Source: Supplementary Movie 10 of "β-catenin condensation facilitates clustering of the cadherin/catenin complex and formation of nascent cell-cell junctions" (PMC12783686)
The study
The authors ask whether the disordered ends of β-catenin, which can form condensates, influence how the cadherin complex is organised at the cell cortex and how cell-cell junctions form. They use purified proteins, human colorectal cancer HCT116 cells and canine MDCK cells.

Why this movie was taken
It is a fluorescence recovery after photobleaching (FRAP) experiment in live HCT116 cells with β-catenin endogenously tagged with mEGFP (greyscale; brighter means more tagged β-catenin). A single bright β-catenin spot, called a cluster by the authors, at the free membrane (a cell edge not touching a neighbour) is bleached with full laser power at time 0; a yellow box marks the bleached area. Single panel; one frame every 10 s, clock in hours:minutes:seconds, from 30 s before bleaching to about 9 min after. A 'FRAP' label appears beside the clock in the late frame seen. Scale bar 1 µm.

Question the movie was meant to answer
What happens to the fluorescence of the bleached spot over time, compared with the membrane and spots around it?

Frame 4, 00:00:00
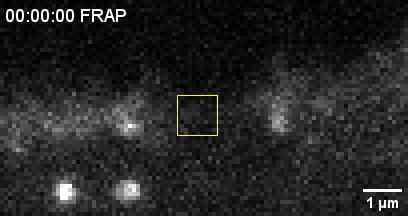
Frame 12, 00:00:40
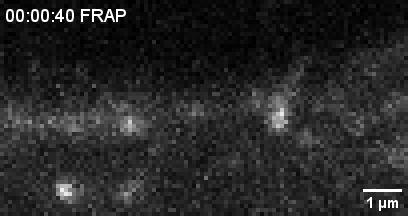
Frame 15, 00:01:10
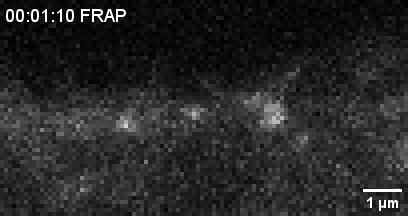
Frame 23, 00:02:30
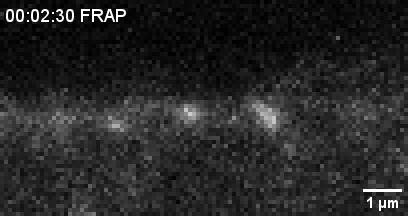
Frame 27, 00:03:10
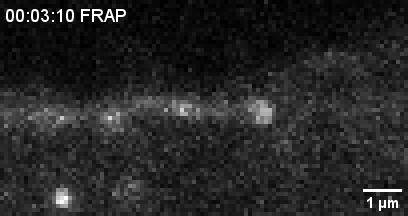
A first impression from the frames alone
The recovery site travels with the edge, keeping its distance from both unbleached clusters. Seen: signal returns as an isolated spot near the old cluster position by 0:20-0:50, before the flanking edge is clearly refilled. From about 1:00 to 3:10 the left cluster, the recovering spot and the right cluster all drift the same way by roughly 0.3-0.5 µm. Their spacings stay at about 1.8 µm and 2 µm, while the inner punctum stays put. The notes describe the return at the old site and the joint drift separately; together they say more. A docking site fixed to the substrate, or random new nucleation, would not be expected to keep station with its neighbours. Inference: the site that recaptures fluorescent β-catenin is built into the moving cortex or membrane, for example as retained cadherin coupled to actin, and keeps its identity while its visible β-catenin is replaced or added to. A membrane fold carried by the edge would look similar.

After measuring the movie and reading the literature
Bleached β-catenin spot refills and drifts with edge
In one bleaching event in one cell, a dimmer β-catenin spot came back at almost the same place between its two neighbours and drifted sideways with them for about three minutes, but it lagged behind and then lost its fixed spacing.

A β-catenin cluster at the free edge of one HCT116 cell is bleached. The first reader proposed that the refilled spot keeps station with its two unbleached neighbours. This rests on one event in one movie, and no cadherin, actin or membrane marker was imaged, so the cause cannot be tested here.

The exact claim does not hold. From 20 to 190 s the middle spot moves 0.67 times as far as the edge between its neighbours, or 0.76 times with a detector that has no memory of earlier frames; synthetic spots show that the tracker does not create this lag. Its left spacing grows from 1.75 to 1.87 µm by about 3 min, then 2.14 µm, while the spot widens from about 0.5 to 1.2 µm. Frame-to-frame movements are not shared once the slow trend is removed.

A weaker claim does hold. Signal at the old relative site falls from about 160 to 2, then rises to 33 at 50 s and 64 at 80 s, while the flanks are still at 7 and 4 at 50 s. The mean early position is 0.02 µm from the old relative site, about 4% by chance. All three spots drift left at 0.11-0.16 µm per minute while an inner punctum stays still. A co-moving site fits with 0.065 µm error, a static one with 0.18 µm. In the first reader's own refutation test, 13 of 55 other edge starts were as steady, but none of 37 that avoided the clusters; those 37 are overlapping starts outside the interval between the neighbours, so this is modest support.

The likeliest reading is ordinary: something attached to the edge outlasts the bleach and refills. Retained cadherin coupled to actin is one inference; a carried fold would look similar. CAAX data argue against folds, but at cell-cell contacts. GFP photoswitching would return in place but acts within seconds, whereas this rise takes over a minute, and the one cell-cell movie shows little such return.

The source paper already reports recovery within free-membrane clusters and pictures this spot at 1:10 and 3:10 between its neighbours. In the text, Figs 5 and 7 and Figs S2 and S5 that I looked at, I found no tracking. Actin corralling and tethering of cadherin are known, and two closer papers could not be opened. What remains new is an approximate co-drift in a single event. Several tracked free-edge clusters with membrane, E-cadherin and F-actin markers would be needed.

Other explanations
1. Membrane fold or favoured curvature carried by the edge (about 18%). For: would also co-move; no membrane dye. Against: mCherry-CAAX was not enriched at clusters, but that was imaged at cell-cell contacts. Not excluded.

2. New nucleation or recruitment in the gap, then passive drift (about 12%). For: lag and spreading. Against: mean first position within 0.02 µm of the old relative site, about 4% by chance, from one event.

3. Reversible GFP dark state or out-of-plane unbleached material refilling the old site (about 7%). For: GFP photoswitching gave a false fast fraction of about 15% in GFP-H2B and would return in place. Against: it acts within seconds; here signal climbs from 2 to 64 over 80 s. The cell-cell cluster went from 60 at 10 s to 72 at 30 s, against 153-164 before, then 66-79 to about 250 s. The 5-plane maximum projection reduces out-of-plane supply but does not exclude it.

4. Stage drift or tracker bias (about 3%). Against: still punctum, memory-free detector, synthetic controls.

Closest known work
Nearest opened: PMC12783686, the source paper, same data. It reports recovery within free-membrane clusters and actin engagement. Left as new: only the measured approximate co-drift with neighbours in one event.

PMC9299298 (opened): modelling paper; F-actin corrals and tethers cadherin, untethered clusters are more mobile. Same general idea; no free-edge FRAP tracking in the passages read.

PMC4728362 (opened): E-cadherin FRAP at junctions, mobile and immobile pools, corralling. Differs in protein and location; no site tracking in the passages read.

PMC4169462 (opened): GFP photoswitching in FRAP; used for a rival.

Not in the open collection, so unread: PMC3613698 (title in a check: F-actin guides cadherin cluster assembly, stability and movement) and PMC2132701 (title in a check: E-cadherin movement on the free surface). Either could already cover the idea.

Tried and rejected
Stage drift: rejected by the still inner punctum, though it fades and gives only 9 good frames. Tracker bias or memory: rejected by a memory-free detector and synthetic spots. Exact co-movement: does not fit over 20-190 s. Frame-by-frame co-motion: not found. Random-position null: 13 of 55 starts as steady or steadier, mostly explained by capture on the clusters themselves; 0 of 37 after excluding these, but few are independent. Edge-patch cross-correlation: M patch moved -0.21 µm against -0.41 µm for L and R at 20-50 to 170-200 s, again a lag; the far-left patch was unreliable (-0.51 then +0.82 µm) and not used. The pre-bleach cluster is saturated on display, so its absolute recovered fraction was not computed.

